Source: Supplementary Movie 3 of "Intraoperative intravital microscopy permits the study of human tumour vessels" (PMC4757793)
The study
The authors built a mobile epifluorescence microscope on a cantilevered arm and used it in the operating room to film blood vessels in the melanomas of living patients, just before the tumours were surgically removed.

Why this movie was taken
It is a representative observation of the tumour of one patient (Patient #10), who had a large nodular melanoma that thinned the overlying skin. The text cites this movie for observations made through the skin before any surgical manipulation; the caption itself does not say so. Single greyscale view, ×100 total magnification. Fluorescein, a green fluorescent dye injected into a peripheral vein, is the contrast agent and appears bright; haemoglobin in red blood cells absorbs light, so vessels can appear dark without dye. Melanin pigment can obscure vessels. The moment of injection is not marked. Acquisition was at 20 frames per second; playback speed is not stated and no clock is printed. Scale bar 100 µm.

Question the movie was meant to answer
What do the vessels of an undisturbed human tumour look like, and what can be seen of blood flow and dye in them?

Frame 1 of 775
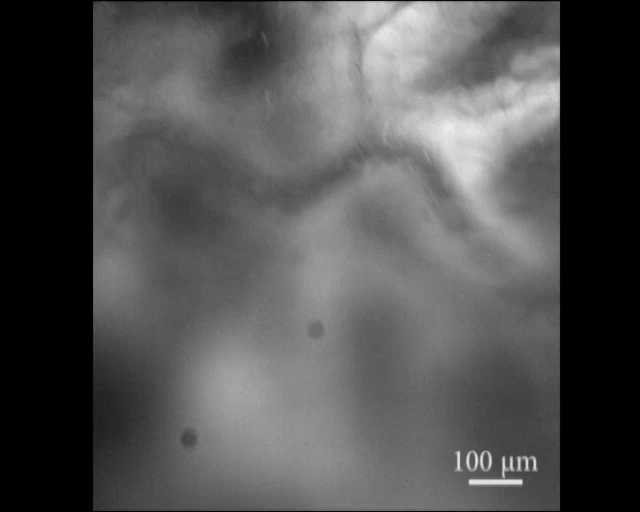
A melanoma feeds itself through vessels it has co-opted from the skin or induced to grow, largely through VEGF signalling. In normal skin, arterioles feed orderly capillary loops that drain into venules, and the endothelium holds plasma protein in while letting small solutes cross. In other tumours, vessels are often tortuous, irregular in calibre, leaky and unevenly perfused. Fluorescein tests this in the patient: it travels in plasma, so its arrival reports perfusion, and because it is small and only partly protein-bound, it also crosses vessel walls into tissue.

Here a winding vessel, roughly 40–50 µm across, carries enough haemoglobin to stand out dark against brighter tissue, and a narrower dark branch appears to meet it at its bend. That width suits a venule or dilated tumour vessel better than a capillary, though its identity is a guess. The lumen holds no obvious bright plasma, so the dye has probably not yet arrived; the surrounding glow could be autofluorescence and scattered light, or dye already in the tissue. The broad, blurred dark areas may be melanin or deeper vessels. Red cells fill the main vessel, but one frame cannot show whether they are moving.

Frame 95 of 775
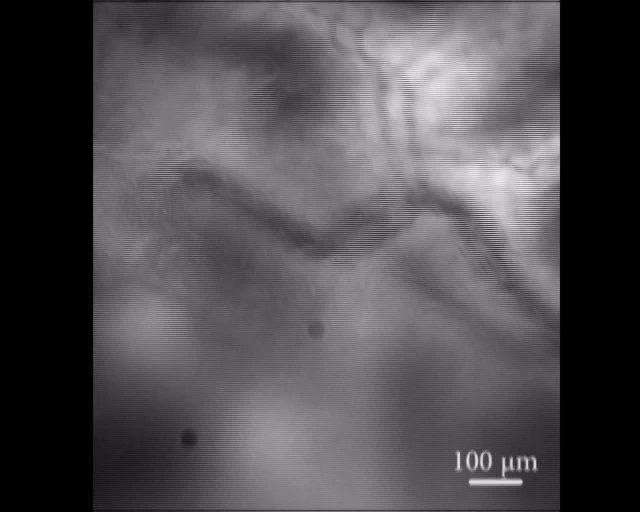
The vessels stay filled with red cells and show no sign of dye arriving, while the tumour and its skin shift and drift in depth as one body, probably from breathing or small movements of patient or microscope. When the tissue briefly comes into better focus, the narrow branch can be traced into the main vessel's bend, supporting the earlier suspicion of a junction. Farther from that junction the branch forks, and a thinner, kinked vessel approaches from the side, so vessels of at least three calibres appear to belong to one network. Small vessels gathering into a wide one would suit venous drainage, but the same layout could be an arteriole dividing, and no moving red cells reveal the direction.

The branch now looks doubled only because interlacing records two positions of moving tissue. The main vessel's apparent darkening follows focus, so it is not evidence of altered filling. Its lumen remains dark from haemoglobin absorption, with no bright plasma front.

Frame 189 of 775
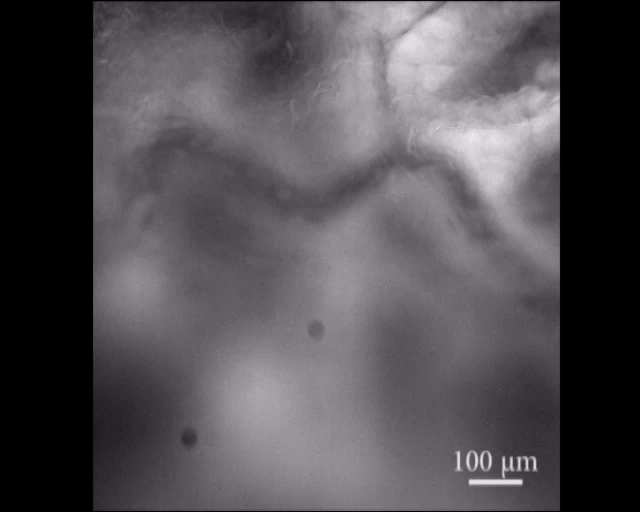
The main vessel remains filled with red cells, and no bright plasma enters it or its branch, so perfusion is still untested by dye. For the first part of this stretch the vessel layer swings in and out of focus about once a second if frames run at acquisition rate; then it blurs for longer and partly recovers. The vessel's contrast weakens and returns with focus while the whole network shifts together, which argues against emptying or constriction.

When the layer is sharp, the branch resolves as a single vessel that splits into a Y, one arm straight and oblique and the other winding and dividing again, confirming both the fork and that its doubling was motion. The kinked side vessel also holds: a dark zigzag line, narrower than the branch, runs through the bright wedge and sharpens together with the branch, so it is probably a tortuous small vessel. As focus rises toward the skin, it is lost beneath a lumpy border, perhaps a skin crease.

Fine curled strands beside the junction are sharp while the vessel beneath is soft, and they travel with it. They are probably keratin flakes of the skin surface, which would place these vessels just below a thinned epidermis, although dermal collagen is possible. Flow direction remains unresolved.

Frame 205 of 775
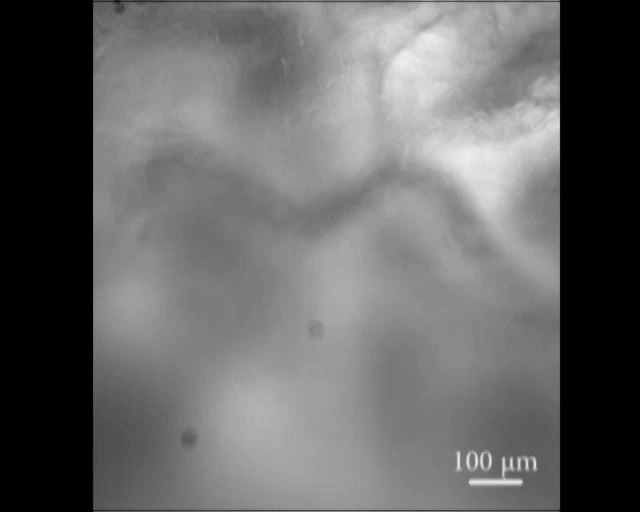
The tumour's vessels keep their course and their red-cell filling, while the tissue's glow flickers rather than rises. At the start of this stretch, and again at its end, the whole view lightens: the darkest regions lift most, the main vessel loses contrast, and fixed specks on the optics pale by a similar amount. The first flicker is gone within about 0.1 s if frames run at acquisition rate, and the view stays at its usual level until the second. Fluorescein arriving in deep vessels or tissue would persist and could not lighten specks on the optics so evenly, so a shift in camera black level or gain is the likely cause. No bright front enters the main vessel or its branch, so perfusion remains unproven.

Between the two flickers, the network blurs and partly refocuses about 30 µm away, within roughly 0.8 s if frames run at acquisition rate. That is fast for a whole resting breath; pulse, part of a breath or handling are possible causes. The lumpy border stays sharp in places while the vessels blur, so it lies at a different depth, probably as a skin-surface fold overlying the kinked side vessel.

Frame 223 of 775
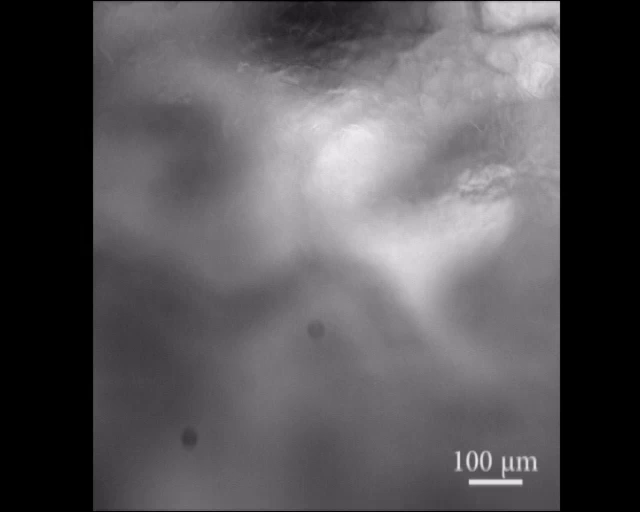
The tumour's vessels are carried sideways and out of focus as one body, with no sign that their calibre or red-cell filling changes. The junction moves about 220 µm, slowly at first and then steadily in one direction, within roughly 0.9 s if frames run at acquisition rate. With no return stroke so far, repositioning of patient or microscope is likelier than a pulse, though part of a breath remains possible.

The branch briefly sharpens where it skirts a bright lobe of tissue, then disappears as focus passes to finely wrinkled material, probably the skin surface. The lumpy border sharpens with it, again favouring a surface fold. A very dark patch enters beside this layer. Dense melanin would explain it, but pooled blood, crust or shadow could too. Dark lines between bright lobes nearby may be skin furrows or small vessels.

The even haze drops, returns and drops again within about 0.3 s before the steady shift carries the tissue away. Fluorescein would not come and go like that, so the haze belongs to the camera, and no bright plasma is resolved.

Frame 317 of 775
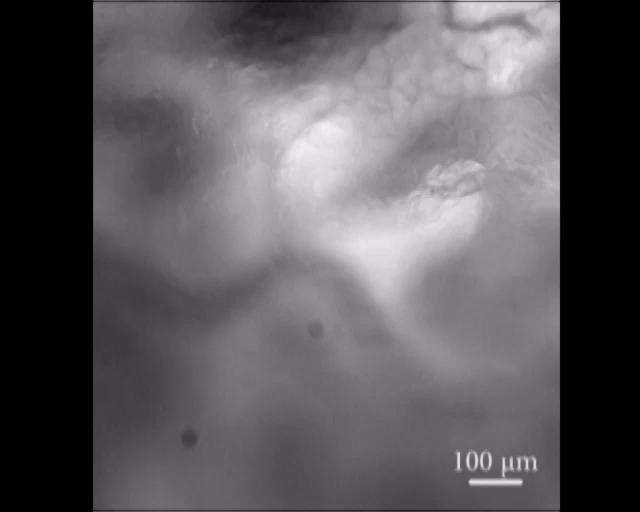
The tumour's vessels ride back and forth with the tissue, still full of red cells and with no bright plasma entering. The junction swings about 60 µm one way, about 145 µm back, and nearly as far out again, before reversing once more. The two outward extremes lie roughly 3 s apart if frames run at acquisition rate, so part of a breath is a candidate; the earlier 220 µm shift may still have been repositioning. On top of this slow swing, the tissue comes into better focus about once a second, five times here. That spacing suits a heartbeat moving the tissue in depth, although handling tremor is possible.

On the last outward stroke the vessel layer comes into focus. The main vessel arches past the junction and continues beneath the bright wedge of tissue, while the branch hugs the bright lobe and forks, so the vessels persisted while out of view. The lumpy border softens at that moment and sharpens again as the vessels blur, strengthening its reading as skin surface.

Beside the very dark patch, a dark vessel some 20–25 µm wide bends in right-angled steps around a bright lobe and keeps its shape throughout, so it is probably another tortuous vessel. Rounded units about 30–50 µm wide, separated by dark seams, also emerge. They could be epidermal cells, small dermal papillae or tumour nests; the seams need not be capillaries. Flow remains unresolved.

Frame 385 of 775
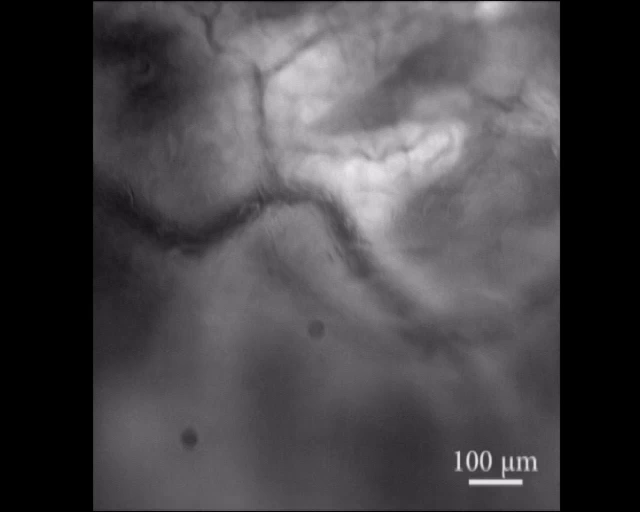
The tumour's network returns to clear focus and stays filled with red cells: the branch leaves the main vessel's bend and splits into a straight oblique arm and a thinner, tortuous one that divides again. Thin vessels winding into a vessel several times wider fit disordered tumour vasculature, though sun-damaged skin can also have winding vessels.

The kinked line runs through the bright wedge whenever the branch is sharp, as it did before, and the lumpy skin-surface border lies above it. The stepped vessel beside the very dark patch also stays in view, with the same right-angled bends. A faint band alongside the main vessel may be a deeper companion.

The vessel layer sharpens four times, about 1 s apart if frames run at acquisition rate, and then the whole network slides about 200 µm. The regular spacing continues the earlier rhythm and suits a heartbeat moving the tissue in depth, but such motion would not prove flow inside these vessels. No bright plasma or moving red cells are resolved.

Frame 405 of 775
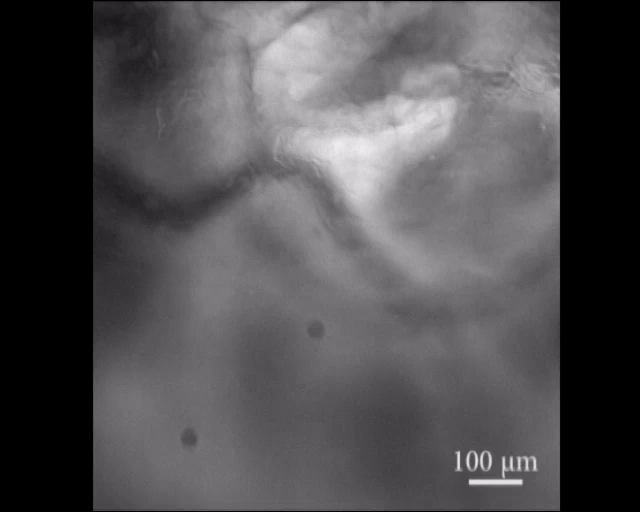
The tumour and its vessels are carried through another pulse-like excursion, with no change in filling. The junction sweeps roughly 100 µm and blurs within about 0.4 s if frames run at acquisition rate, then returns part of the way more slowly. About 0.9 s after the last clear view, the vessel layer sharpens again. A quick thrust with a slower return, at a little over 60 per minute, strengthens the case for a heartbeat, though a regular handling tremor is not excluded. Sideways and depth motion occur together in this stroke.

The kinked line returns with the same shape inside the bright wedge, supporting a real vessel. As the view passes on, the curled strands at the junction sharpen while the vessels soften, again placing them at different depths. The tissue's even haze during the blur reverses, so it does not signal dye. Flow remains unresolved.

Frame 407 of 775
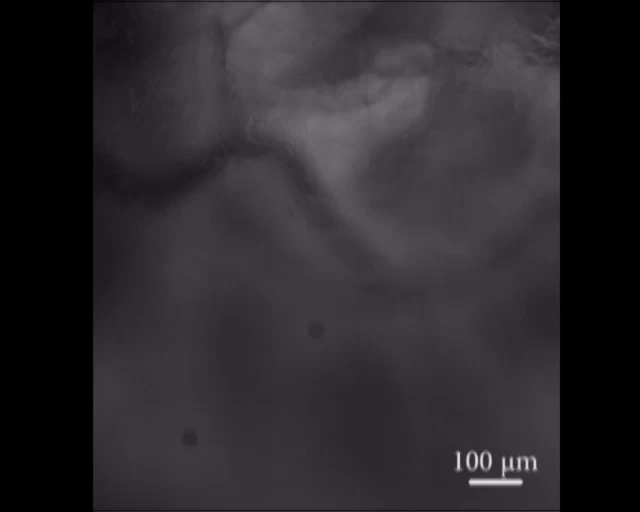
The melanoma's vessels show no change in course, width or red-cell filling, and the sudden dimming almost certainly comes from the imaging rather than the tissue. Bright wedge, vessels and surrounding tissue all drop to roughly half their brightness within two frames, about 0.1 s if frames run at acquisition rate. Fluorescein washout, bleaching or a change in blood content would not act so fast and so evenly. Lower exposure, gain or excitation, or an image blended with a blank one, would all fit, and nothing in the tissue tells them apart.

The main vessel and its branch remain darker than their neighbours, as haemoglobin absorption predicts, and no plasma stands out brighter. The network also moves about 65 µm as one body in the same interval. The tissue has moved this fast several times before while the image stayed bright, so the step is ordinary motion and does not show that time was cut out. Dye arrival must be judged by vessels brightening relative to nearby tissue.

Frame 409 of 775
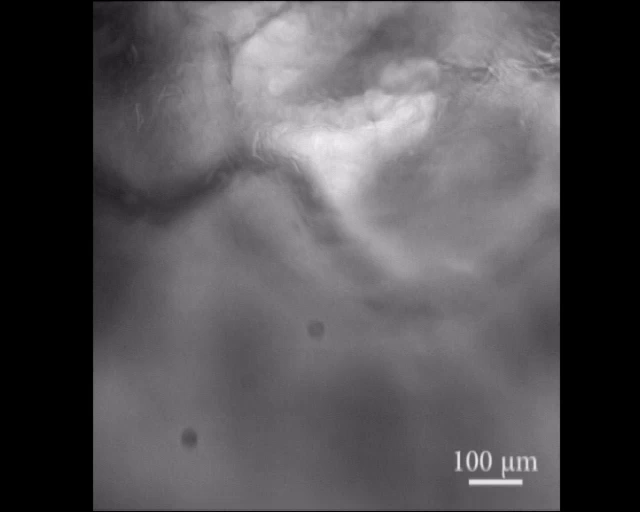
The melanoma's vessels keep their course and remain dark with red cells, while the whole scene regains its brightness within two frames (about 0.1 s if frames run at acquisition rate). Fluorescein carried by blood should brighten the lumens before spreading into tissue, yet here tissue and vessels lighten together, back to the level before the dimming, and the main vessel still contrasts darkly with the bright wedge. That fits an imaging step, not a bolus. Across the whole dimming the network has moved only about 40 µm and shows the same layer, so the take looks continuous and no dye filling was probably missed.

The network shifts about 30 µm as the brightness returns, too little and too briefly to be read as a heartbeat by itself. Curled strands at the bend are crisp above a softer vessel, again placing surface flakes over it, and the branch's straight oblique arm can still be traced. The main vessel's descending limb looks faintly streaked lengthwise; overlying strands or a second vessel could explain this. Flow remains unresolved.

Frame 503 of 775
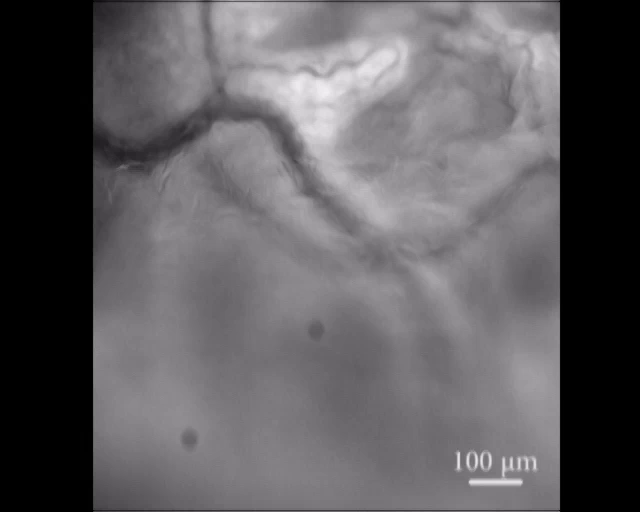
The tumour's vessels form a wider network than was visible before, still filled with red cells, as focus reaches deeper into the vessel layer. It does so repeatedly: the network sharpens and softens about once a second if frames run at acquisition rate, alternating between the curled surface strands and the deeper vessels. The same spacing has now lasted many cycles, which strengthens the case for a heartbeat moving the tissue, though not for flow within these vessels.

At the deepest views, the main vessel's descending limb runs to a crossing with an oblique vessel from the side, and darker bands continue beyond it. The faint companion is now a distinct narrower vessel that converges on the same point, as I suspected. Shared junctions seem likely, although overlap at different depths could mimic some of them.

Beyond the bright wedge, a line roughly 15 µm wide makes abrupt turns before fading. It is probably a tortuous small vessel, a form common in tumours. The wedge's kinked line softens when the main vessel is sharpest, so it lies shallower.

The lengthwise streaks vanish at depth and return as focus rises, so they come from overlying strands, not a second vessel. No lumen brightens with dye, and flow remains unresolved.

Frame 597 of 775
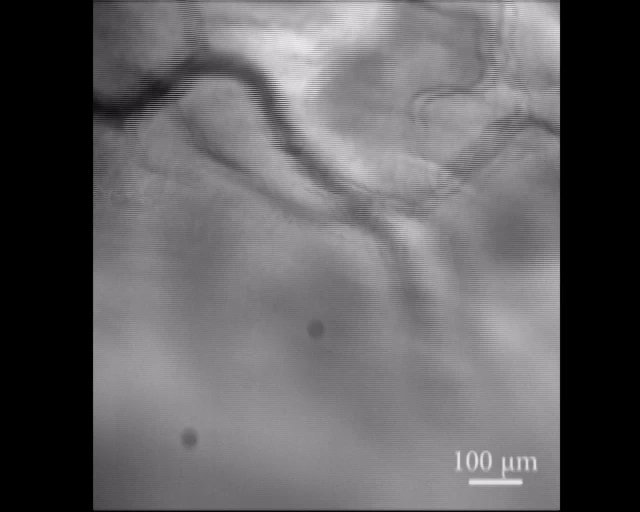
The tumour's network keeps its course and red-cell filling while its depth swings under the objective about once a second if frames run at acquisition rate: five times the deeper vessels sharpen, and between them focus retreats toward the curled surface strands. The steady spacing continues the heartbeat-like rhythm rather than a slow breath.

At the deepest focus, about a second before the end of this stretch, the companion, roughly 20 µm wide, is continuous to its meeting with the main vessel. Its other end bends toward the main vessel farther back, so the pair may enclose an island of tissue as a parallel loop. Only one end is well supported, and overlap remains possible. Beyond the meeting point the main vessel appears to continue, turning deeper and blurring. A thin branch also shows, leaving the main vessel's lower bend.

The small vessel beyond the wedge makes a hooked turn and then descends to the oblique vessel, strengthening the reading of tortuosity. The wedge's kinked line is lost in the deepest view, confirming that it is shallower. The oblique vessel's doubling in the last view is motion, not plasma lining its walls. No lumen brightens with dye, and flow remains unresolved.

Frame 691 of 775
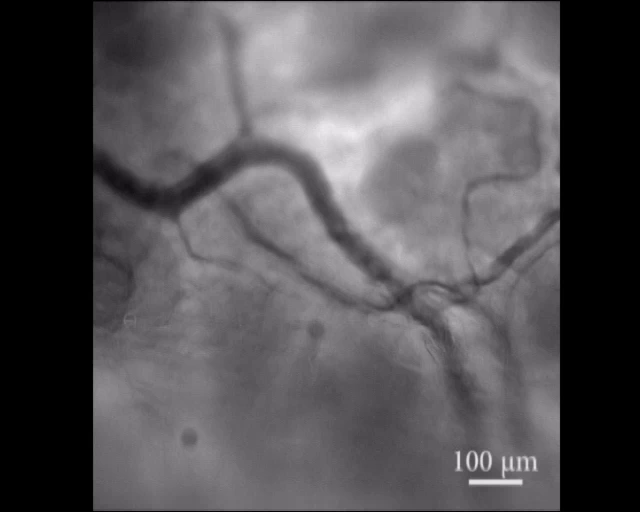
The tumour's network gives its fullest view yet, as focus returns to the deeper vessels about once a second if frames run at acquisition rate. A branch a little over 10 µm wide leaves the main vessel's lower bend and turns abruptly, and the hooked vessel can be followed into the oblique vessel. Abrupt steps between such fine vessels and a 40–50 µm trunk fit poorly ordered tumour growth, although a small tributary entering a venule could look similar.

The companion seems to arch across the main vessel toward the oblique vessel, so the shared junction I favoured may be a crossing, and the proposed parallel loop is weaker; its other end fades before reaching the main vessel. A thinner vessel runs alongside the oblique one, so two vessels may travel as a pair here. The oblique vessel widens abruptly and darkens in patches. The patches keep roughly the same places over successive deep views, so uneven calibre or depth is likelier than red-cell columns moving past.

During a shallower view, the wedge's kinked line sharpened and seemed to reach the branch near its junction, supporting a superficial capillary. The vessels remain dark, without resolved dye or flow.

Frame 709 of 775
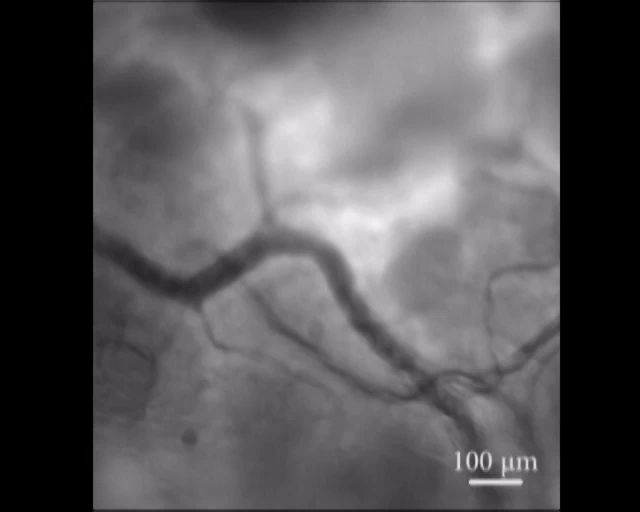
The tumour's microvessels lie in stacked layers, and one swing in depth separates them. As focus rises, the companion and the 10 µm branch fade while the upper branch's Y fork and the wedge's kinked line sharpen; then the deeper set returns within about 0.1 s if frames run at acquisition rate. The whole excursion takes about 0.9 s, again heartbeat-like, while the network also drifts roughly 170 µm, mostly in one direction.

The kinked line resolves as a zigzag no more than about 14 µm wide, blur included, that keeps its bends while moving with the tissue, so it is probably a tortuous superficial capillary. It fades just short of the upper branch, leaving their connection likely but unproven. Such winding would suit VEGF-driven growth, though chronic skin damage or compression could produce it too.

The main vessel's edges look serrated only in the shallow view, so overlying surface texture is likelier than a beaded wall. Red cells still darken the lumens, and neither bright plasma nor flow is resolved.

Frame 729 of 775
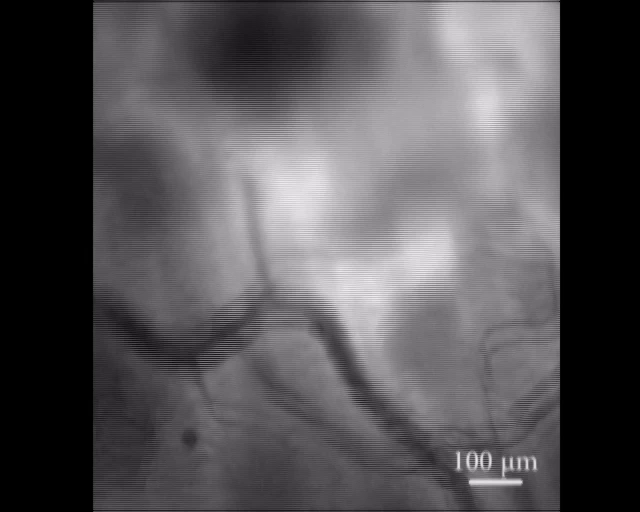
The tumour's layered network goes through another heartbeat-like swing, about 1 s long if frames run at acquisition rate, with a slow rise to the superficial vessels and a plunge back toward the deeper ones within about 0.15 s. That asymmetry repeats the previous cycle, so transmitted pulse gains support, although handling is not excluded. Sideways drift continues, with one partial reversal.

During the long shallow phase, one arm of the upper branch's Y curves away and appears to divide again, revealing a tree of progressively finer vessels. The zigzag capillary keeps its bends but still fades roughly 20 µm short of the branch, so their junction remains unproven. A second, short wavy thread beneath it may be another capillary.

The very dark patch has a crisper edge in shallow focus, favouring superficial melanin or crust over deep blood. The main vessel's serrations again appear only there. Its split, pale-centred look after the plunge is motion doubling, not plasma; no dye front or flow is resolved.

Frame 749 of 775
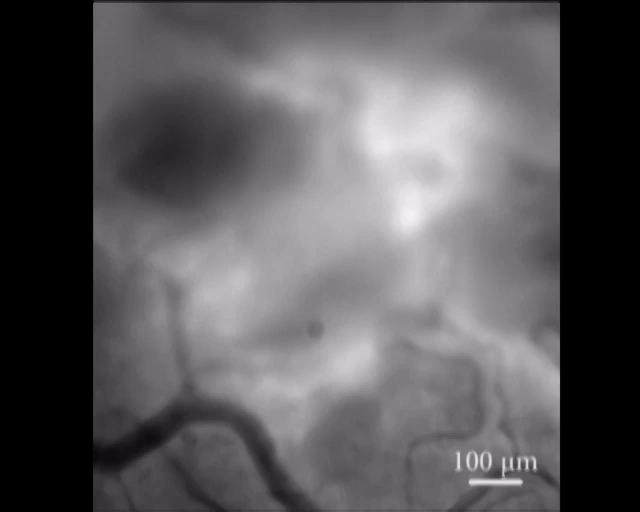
The tumour's vessels complete a third pulse-like swing: superficial vessels stay sharp for about half a second, then blur within about 0.2 s as focus drops back to the deeper layer. Successive plunges lie about 1 s apart if frames run at acquisition rate, which favours a transmitted heartbeat, though this rise was quicker than the slow one I described before. The network meanwhile drifts about 230 µm.

In the shallow phase, the zigzag capillary can be followed almost to the upper branch's wall, so their connection now looks probable. The stepped vessel beside the very dark patch, about 25–35 µm wide, is again in full view and blurs in deep focus, so it too is superficial.

As focus drops, the hooked vessel shows further near-right-angle turns, and the thin wavy vessel alongside it runs down to meet the oblique vessel at the top of its arch. With the hooked vessel joining lower down, the oblique vessel appears to collect or supply at least two small tortuous vessels. Tortuosity at several calibres and depths suits disordered tumour growth. In deep focus the main vessel is smooth-edged and uniformly dark with red cells; no dye or flow is resolved.

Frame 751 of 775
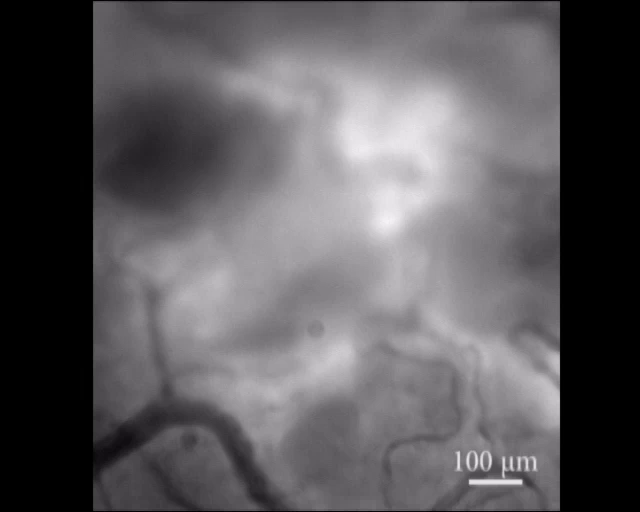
The tumour's vessels keep their calibre and red-cell filling while the tissue slides about 40 µm as one body, within roughly 0.1 s if frames run at acquisition rate. Focus holds in the deeper layer: the hooked vessel and its wavy neighbour stay sharp, so this continues the lateral drift rather than starting another plunge in depth.

The drift brings more of a curved vessel into view beyond the wavy neighbour. Two dark limbs, each roughly 15–20 µm wide, turn back around a bright core, suggesting a hairpin. Skin capillaries form such loops, and enlarged or irregular ones are described in melanoma; a single vessel skirting a bright fold is also possible. The core is probably tissue, since a bright lumen would need brighter plasma elsewhere, and none appears.

The round dark spot now exposed inside the main vessel's bend stays put while the tissue moves, so it belongs to the optics, not to a side branch or leaked blood. Dye and flow remain unresolved.

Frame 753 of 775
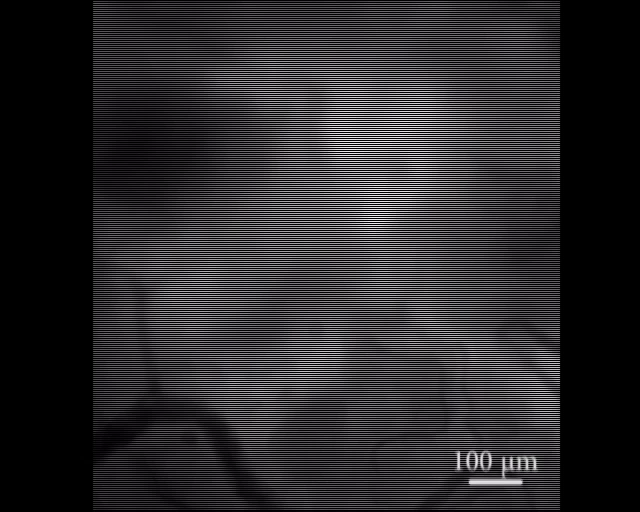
The tumour's vessels keep their course, width and red-cell filling, and the abrupt darkening comes from the recording: alternate image lines have gone black across tissue and vessels alike, while the lines between them are as bright as before and the scale bar added later stays bright. Washout of fluorescein, loss of perfusion or a change in red-cell content could not remove every second line. A clip that stops between the two interlaced halves of one image would look like this, so the footage has probably just ended. The earlier brief dimming was different, since it halved all lines evenly.

On the surviving lines, the network has slid about another 25 µm in the same direction, continuing the lateral drift with no clear new plunge in depth. That drift brings slightly more of the suspected hairpin into view, with its two dark limbs still flanking bright tissue and moving with the other vessels. This modestly supports a real looped or sharply bent vessel. No plasma brightens, and dye arrival and flow remain unresolved.

